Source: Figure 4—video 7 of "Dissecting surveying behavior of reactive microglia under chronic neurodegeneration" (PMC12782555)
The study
The authors make acute slices of cerebral cortex from mice infected with prions (SSLOW strain, injected intraperitoneally) and from non-infected mice, and film microglia live to learn how they monitor neurons during chronic disease.

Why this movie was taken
It is one of several examples of the behavior of individual myeloid cells in infected cortex, here from a Cx3cr1/EGFP mouse at the advanced stage of disease (162–169 days after inoculation). EGFP (green) replaces part of the Cx3cr1 gene and labels all myeloid cells, resident microglia as well as any infiltrating cells. Hoechst (blue) stains nuclei; the authors use it to locate neurons. Single panel, 10x objective, slices about 20 µm thick, imaged as z-stacks with 2 µm steps. One image every 5 min for 3 h; no clock is printed. Scale bar 20 µm. Added labels: dashed rectangles with green numbers 1 and 2 mark two EGFP-positive cells; dashed white circles 1, 2 and 3 mark neurons. Player controls visible at the bottom are not data.

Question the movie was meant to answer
What do the green cells do over 3 h, and how do they relate to the circled neurons?

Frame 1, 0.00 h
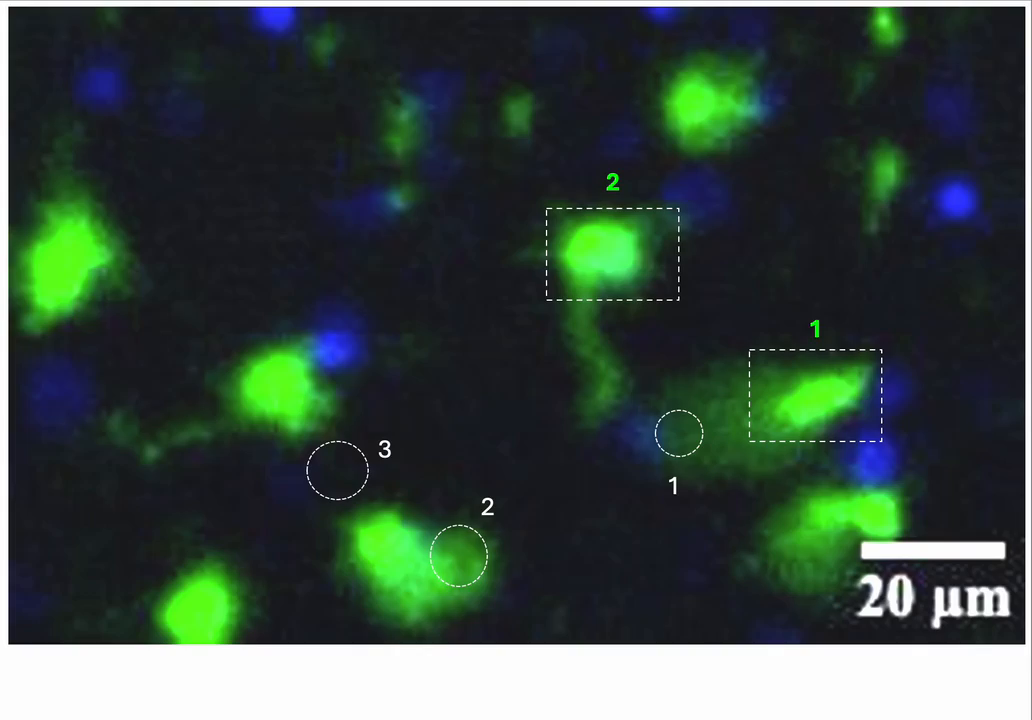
The system is the microglia of prion-infected cortex and the neurons they monitor. In healthy cortex, microglia keep small, nearly stationary bodies in separate territories and survey with fine, motile branches that touch neuronal somata, reading cues such as purines and fractalkine, the ligand for CX3CR1. The movie asks what replaces this when neurodegeneration is chronic: whether reactive cells hold their ground, reach out or travel, and how long they stay with a neuron.

The EGFP-positive cells already look reactive, with bulky bodies about 10 µm across and few visible branches, although fine processes could be missed at 10x. Since EGFP marks all myeloid cells, some could be infiltrating. Cell 2 is polarised, with a round body and one thick process reaching about 20 µm toward neuron 1. Cell 1 has an elongated body and a broad, dimmer sheet, probably a thin lamella, extending to the circle at neuron 1. A dim nucleus, probably neuron 1's own, lies just outside that circle, between the sheet and the tip of cell 2's process. An unnumbered cell rims the circle at neuron 2, but no distinct Hoechst signal fills the dim interior; a vacuole or a fold of the cell would look the same as envelopment, and the neuron's nucleus could instead lie under the bright body beside it. Neuron 3 lies free between two cells. One frame cannot show movement.

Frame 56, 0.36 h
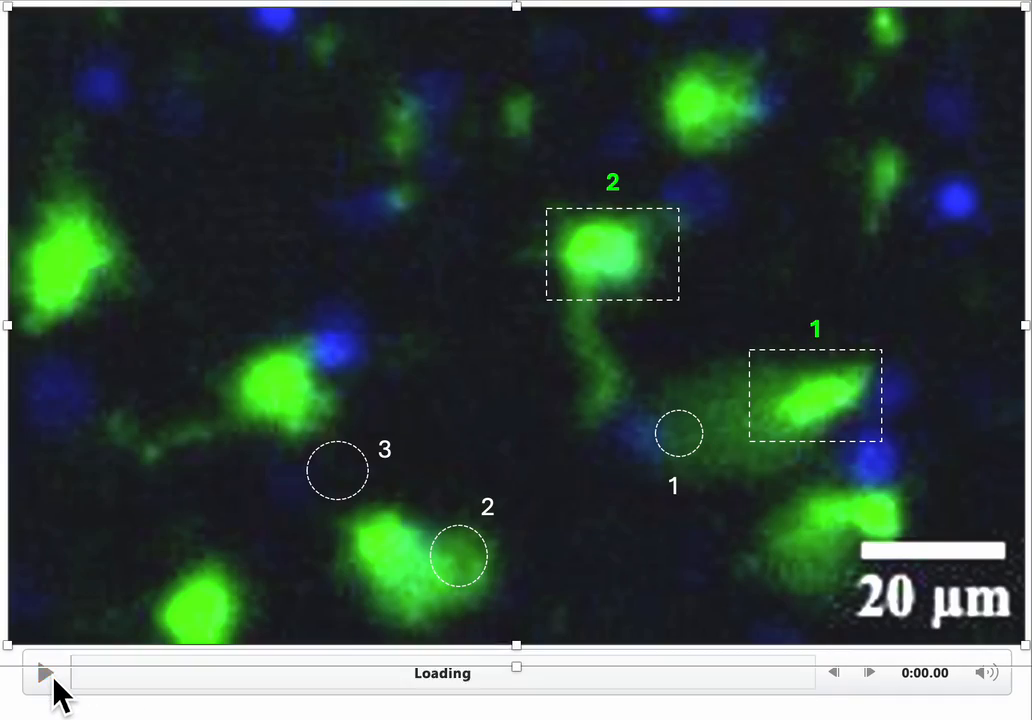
The microglia and neurons have not been followed through any biological time yet. The recording is still on its opening image, with the player at 0:00.00, so the 0.36 h label does not represent 0.36 h in the slice. Cell 2's process, cell 1's broad sheet beside neuron 1, the cell around neuron 2 and even the faint, thin process of the cell above neuron 3 are identical throughout.

This stillness therefore cannot be read as microglia holding their ground or as stable contact with neurons. Living microglia usually remodel fine processes within minutes, so a complete lack of change in every cell fits a held image better than quiescent cells. Whether cell 1 or 2 is travelling, and whether the cell at neuron 2 is truly enveloping it, remains open until the time-lapse begins.

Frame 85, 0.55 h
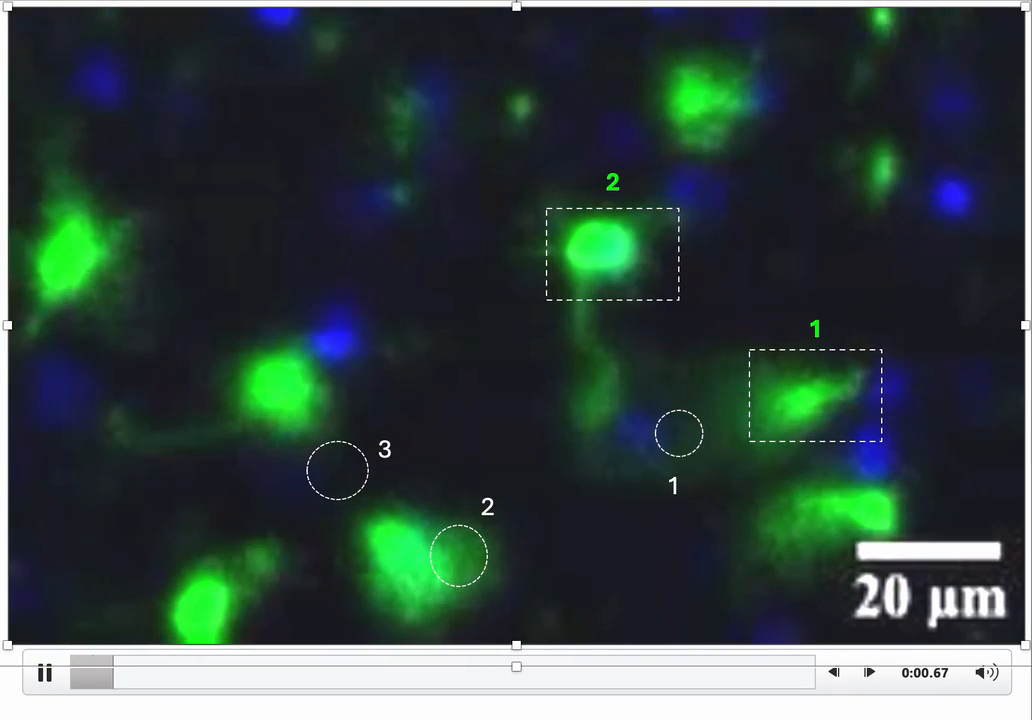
The reactive microglia now reshape their processes while their bodies barely move. The player has advanced two image steps, so about 10 min have probably passed in the slice, not the time on the label.

The cell below and to the left of neuron 3 changes most. Within one 5-min step it shows a blunt, knob-tipped process, roughly 8 µm long, pointing into the space near neuron 3 without touching it. Actin-driven protrusion could act this fast, though an existing branch swinging into focus would look similar. The cell above neuron 3 keeps its long process, which has straightened.

Cell 1 loses much of the bright part of its body, and its sheet beside neuron 1 fades, suggesting retraction or a shift in depth; cell 2 stays bright, so general bleaching is unlikely. Cell 2's body rounds up while its process thickens at the far end, beside the dim nucleus at the edge of circle 1, which is probably neuron 1's own. The cell at neuron 2 stays in place, so envelopment remains possible but unproven.

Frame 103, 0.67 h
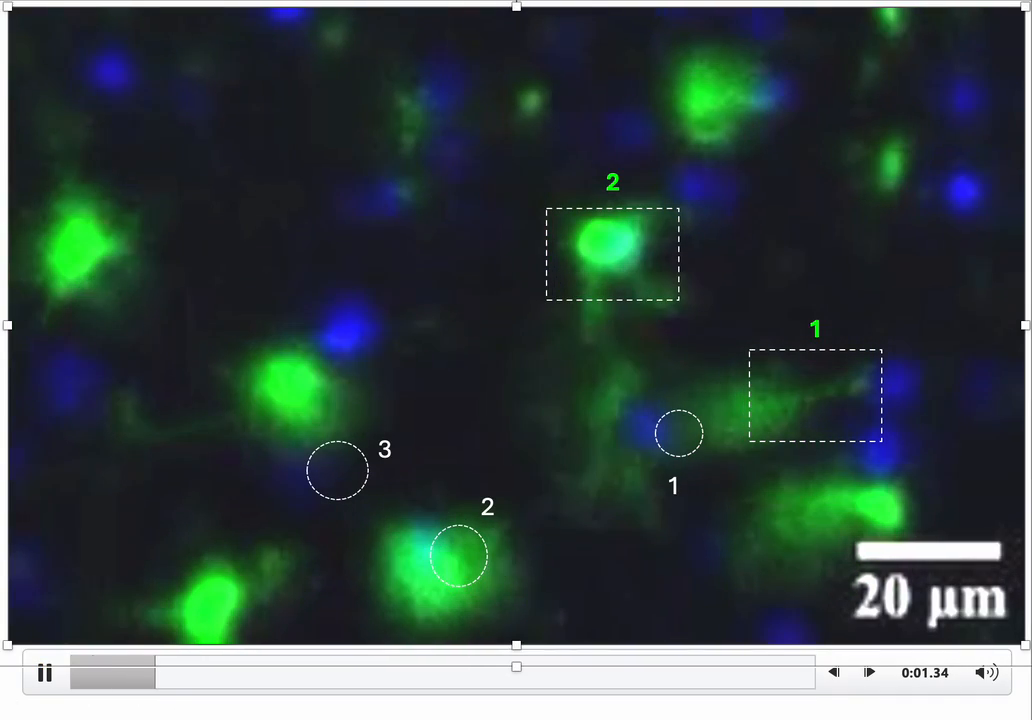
Cell 1 is probably shifting its body toward neuron 1. Over the two image steps (about 10 min) its EGFP leaves the compact body and becomes a broad, dimmer mass roughly 8 µm closer to the neuron, with a thin tail still reaching back to its old site. All nuclei drift together by only 1–1.5 µm the other way, so drift cannot explain this. Pulling the body forward while the rear stays attached would leave such a tail; the dimming could be flattening or a move in depth. My earlier suggestion of retraction now looks less likely.

Cell 2's body stays put apart from the drift, while the end of its process fans into a faint sheet beside the nucleus at the edge of circle 1, probably neuron 1's own. Both cells thus spread toward one neuron, though contact is unresolved.

The cell at neuron 2 rounds up and its body slides about 3 µm relative to the tissue. A nucleus now shows at its trailing upper edge: the body is moving across that nucleus toward its far side, rather than closing around it. Whether this is neuron 2's nucleus or the cell's own is still open. The leftmost cell extends a fine process and withdraws it within one step, so surveying persists.

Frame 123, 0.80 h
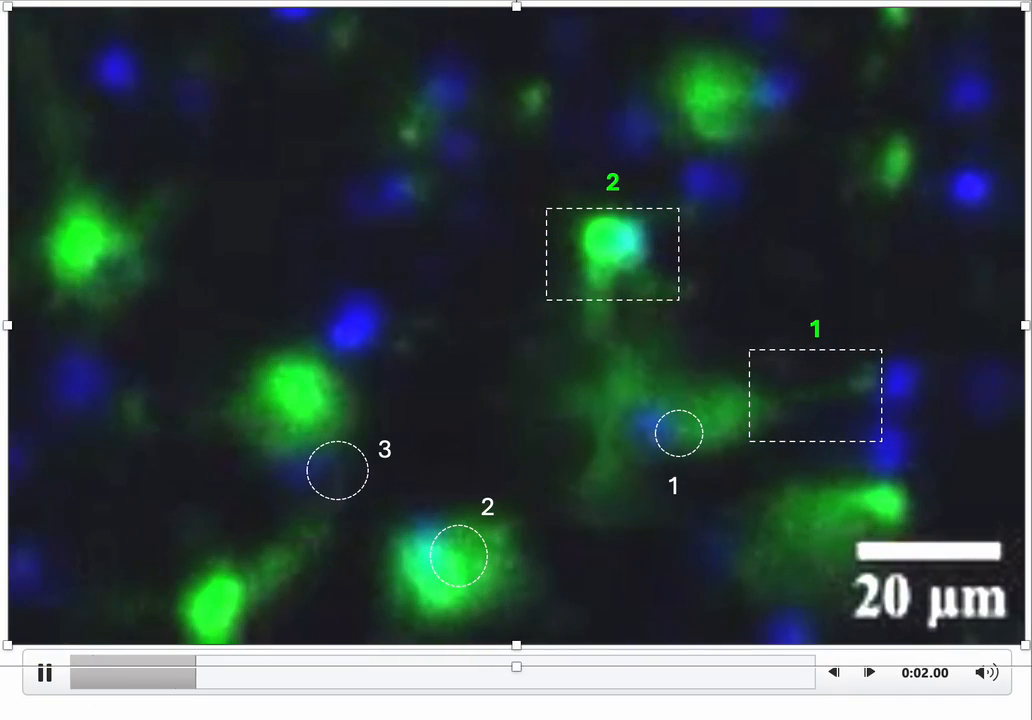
Two microglia now converge on neuron 1. Over two image steps (about 10 min), cell 1's EGFP mass shifts another 3–5 µm toward it, against the slight tissue drift, and reaches the neuron's near side, while the thin trailing process still reaches back to the old site. This supports forward body movement. Cell 2's process broadens at its far end until its sheet merges with cell 1's signal around the nucleus at neuron 1. In cell 2's body, EGFP gathers at the base of the process beside a clearer nucleus, perhaps because cytoplasm is moving into it. Contact or engulfment is unproven, since the sheets could lie above or below the neuron.

The cell below neuron 3 extends its process about 7 µm, mostly in the second step. That is over 1 µm/min, within the range known for microglial processes, and its tip stops a few micrometres short. The cell above loses sight of its long process and its body edges about 1–1.5 µm toward the same neuron. The cell at neuron 2 stays, consistent with prolonged association.

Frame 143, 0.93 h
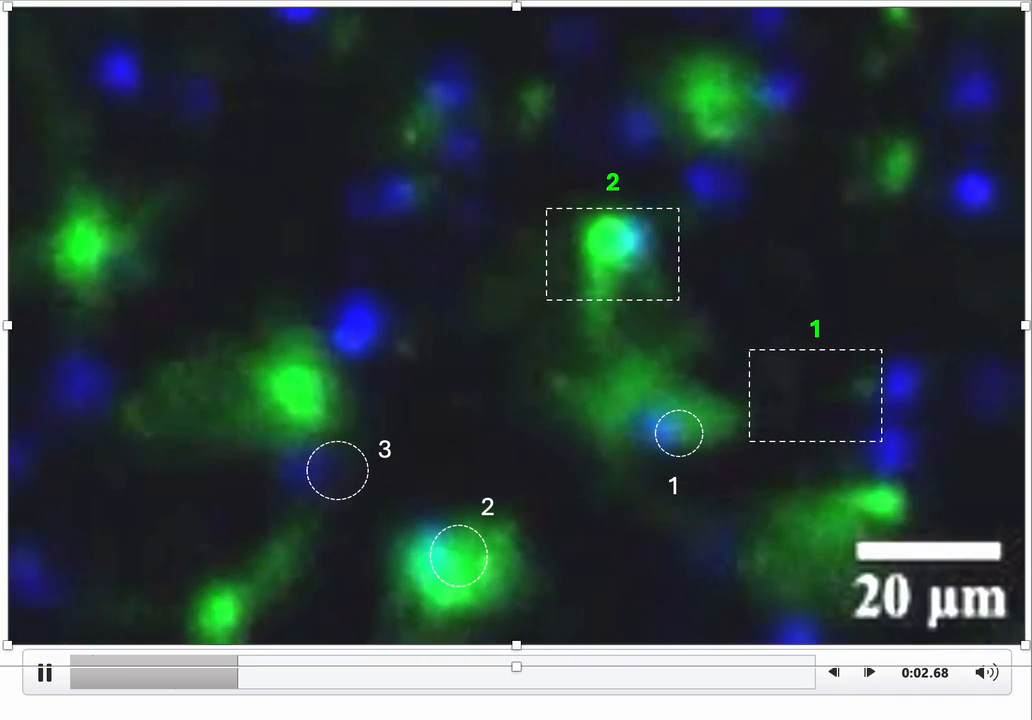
The microglion above neuron 3 polarises away from it. Over two image steps (about 10 min) it spreads a broad, dim sheet about 15 µm from its body, faint in the first step and clear-edged in the second, while the body hardly moves and keeps the small approach it had made to the neuron. Actin-driven lamellar spreading would fit, though a sheet tilting into focus could add to it.

Cell 1 loses its thin trailing process in the second step, apart from a spot left at the old site, and the rear edge of its EGFP mass moves about 4 µm closer to neuron 1. Release of the rear attachment would complete a forward step, as in other crawling cells. The sheet it shares with cell 2's process loses its lower lobe and gathers around the nucleus at neuron 1, but engulfment remains unproven. In the second step a very faint haze of EGFP also appears on the far side of cell 2's process, away from neuron 1, possibly the start of a new lamella.

Below neuron 3, the cell's body shrinks and dims while its process persists, still short of the neuron; cytoplasm moving forward or a depth change could explain this. The cell at neuron 2 stays.

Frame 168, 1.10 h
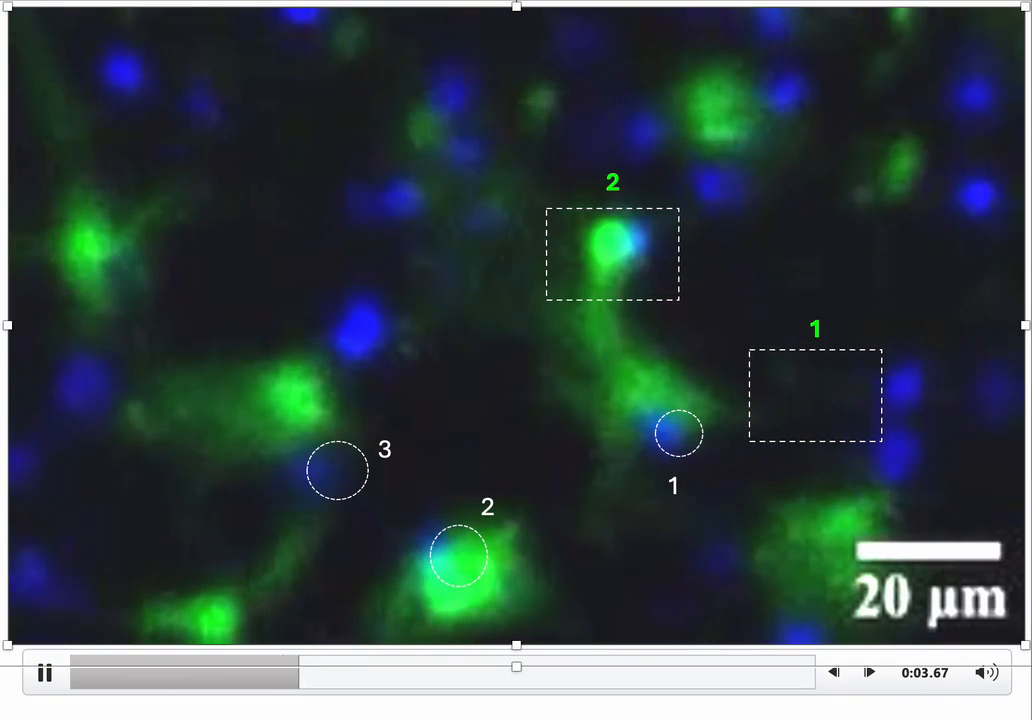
The microglion below neuron 3 becomes bipolar. Over three image steps (about 15 min) its process toward the neuron persists, curving thinly, and its faint tip comes to the neuron's lower edge. In the second step a second process, about 8–10 µm long, appears on the opposite side. With the body nearly in place, the cell looks as if it is probing or anchoring in two directions rather than travelling, though a branch entering focus could look similar.

Cell 2's process thickens and brightens into a continuous arm to the sheet at neuron 1, probably as cytoplasm moves into it. EGFP withdraws about 3 µm from the neuron's far side, leaving the sheet mainly against one flank. This weakens the case for engulfment; cells 1 and 2 can no longer be separated there. On the other side of the arm, a dim haze creeps about 8 µm farther from neuron 1, like a thin lamella feeling its way forward, though which cell owns it is unclear.

The cell at neuron 2 spreads a skirt and shifts only about 1 µm relative to the tissue, so overlap continues. Above neuron 3 the lamella persists, so it was not a momentary focus change. The leftmost cell extends a process that then fades, consistent with continued surveying.

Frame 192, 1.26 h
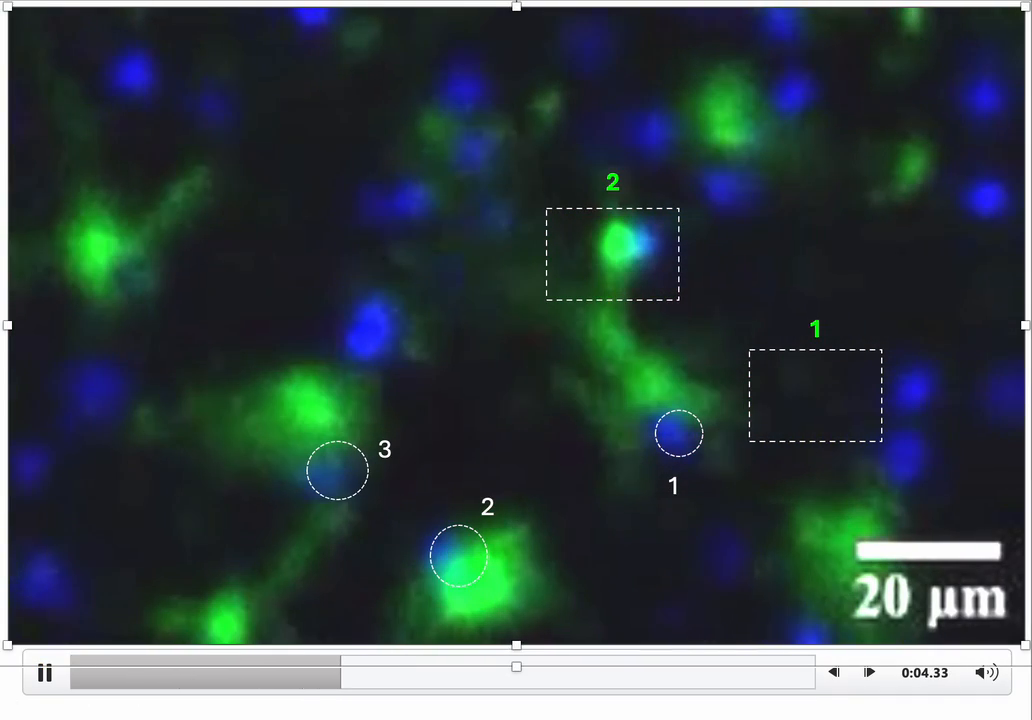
Two microglia now close in on neuron 3 from opposite sides. Over two image steps (about 10 min), the cell above swings its cytoplasm toward the neuron: its rear lamella shrinks and dims while the body broadens on the leading side, and by the second step its EGFP overlaps the neuron's upper part. This exceeds the 1–1.5 µm tissue drift and fits the cell reversing its polarity, so its earlier turn away was temporary. The cell below keeps its arm at the neuron's lower edge, now fuller, while its opposite process fades. This looks more like commitment to one side than two-way probing, though true contact is unresolved in depth.

Cell 2's arm narrows near the body, and the sheet thins around neuron 1, whose nucleus is less covered. The cell at neuron 2 slides 1–2 µm farther off the Hoechst signal there, making it less likely to be that cell's own nucleus. The leftmost cell shows a thick process about 10 µm long, consistent with continued surveying.

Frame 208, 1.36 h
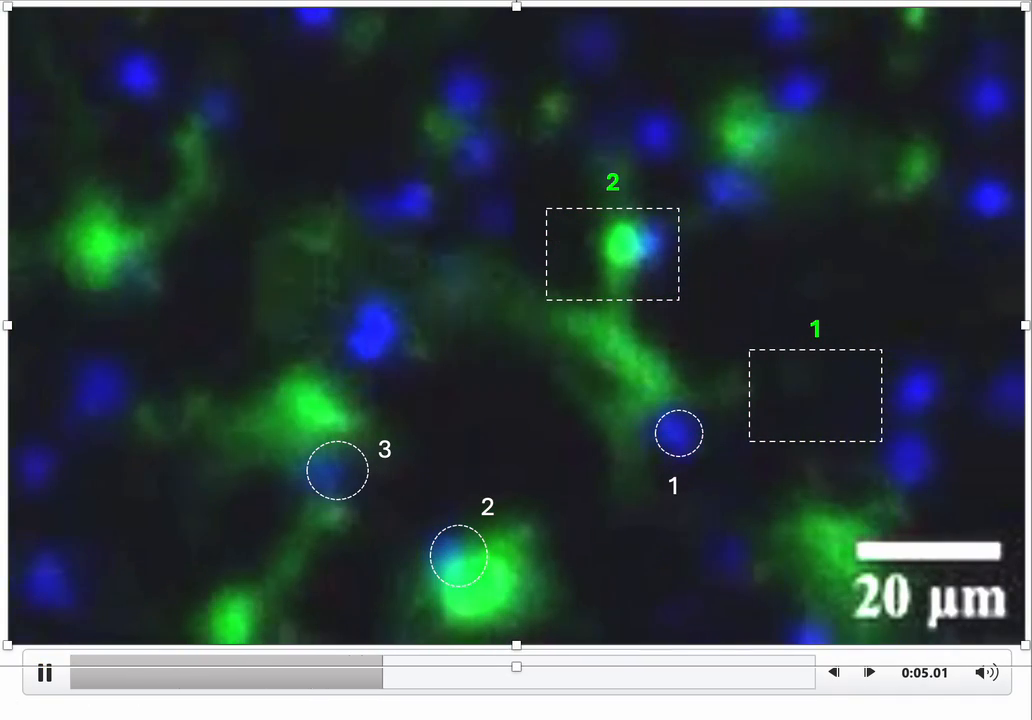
Cell 1 is probably leaving neuron 1 and moving on. Over two image steps (about 10 min), the EGFP mass at the neuron shifts about 4–5 µm away, beyond the slight drift, and leaves the nucleus almost uncovered. The faint haze that already lay beyond cell 2's process strengthens: it is still diffuse in the first step and a clear band 20–30 µm long in the second, with a fainter patch some 20 µm farther ahead. The mass and band form one diagonal cell-like shape crossing the end of cell 2's stalk, as if cell 1 were crawling past a stationary cell 2, led by a long, thin lamella that had gone ahead of the body. Much of what I called cell 2's arm may therefore be cell 1, though a branch of cell 2 could look similar. Either way, engulfment of neuron 1 now looks unlikely.

The upper-right microglion also spreads a sheet, about 15 µm long, while its body condenses. The leftmost cell's process bends and lengthens toward a nearby nucleus. Above neuron 3, the cell compacts but stays beside it; the lower arm persists, as does the cell at neuron 2.

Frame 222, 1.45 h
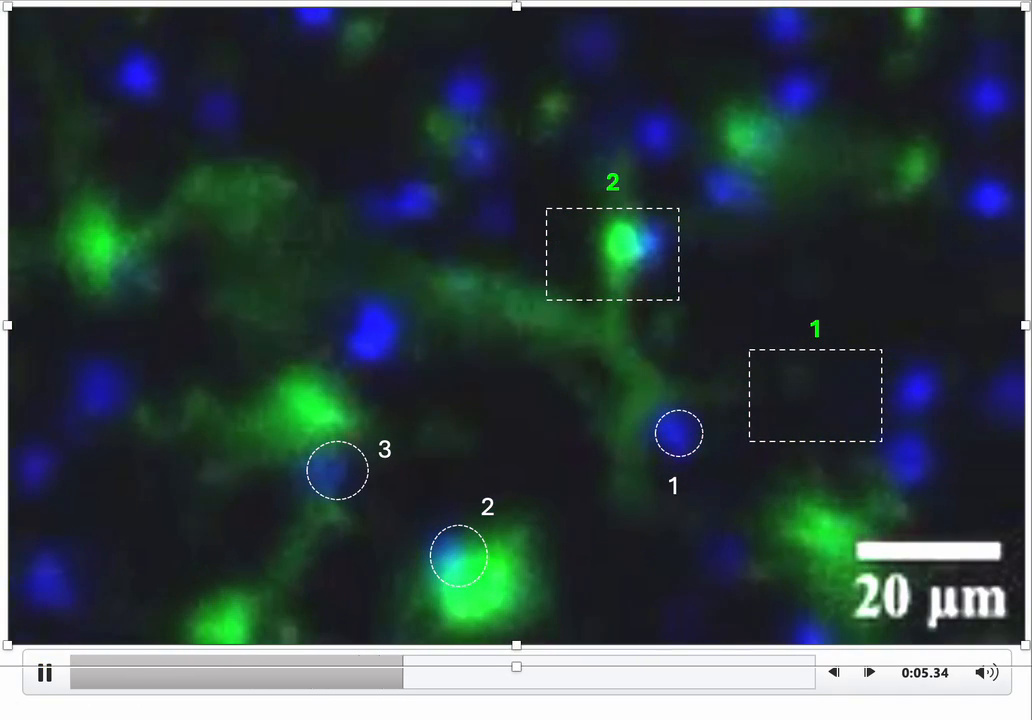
Cell 1 appears to be pulling away from neuron 1, advancing past a stationary cell 2. In one image step (about 5 min), the dense EGFP mass between cell 2 and the neuron empties, while the hazy lamella ahead becomes a defined band more than 20 µm long. Most nuclei barely move, so drift cannot explain this. The brightest region relocates by over 10 µm, fast for a microglial body, so cytoplasm probably streamed into an existing extension; a change in depth could add to it.

With that mass gone, cell 2's own process is visible as a slender arm reaching neuron 1's flank. This supports my reading that its earlier thickening was largely cell 1, although the two still join, and a branched cell 2 remains possible.

The leftmost cell's process now ends in an arched sheet about 17 µm wide and no longer reaches the nearby nucleus. It borders cell 1's leading haze, so ownership is uncertain. The lower-right cell's body shifts about 3 µm. At neuron 3 the lower arm dims but persists; the cell at neuron 2 stays.

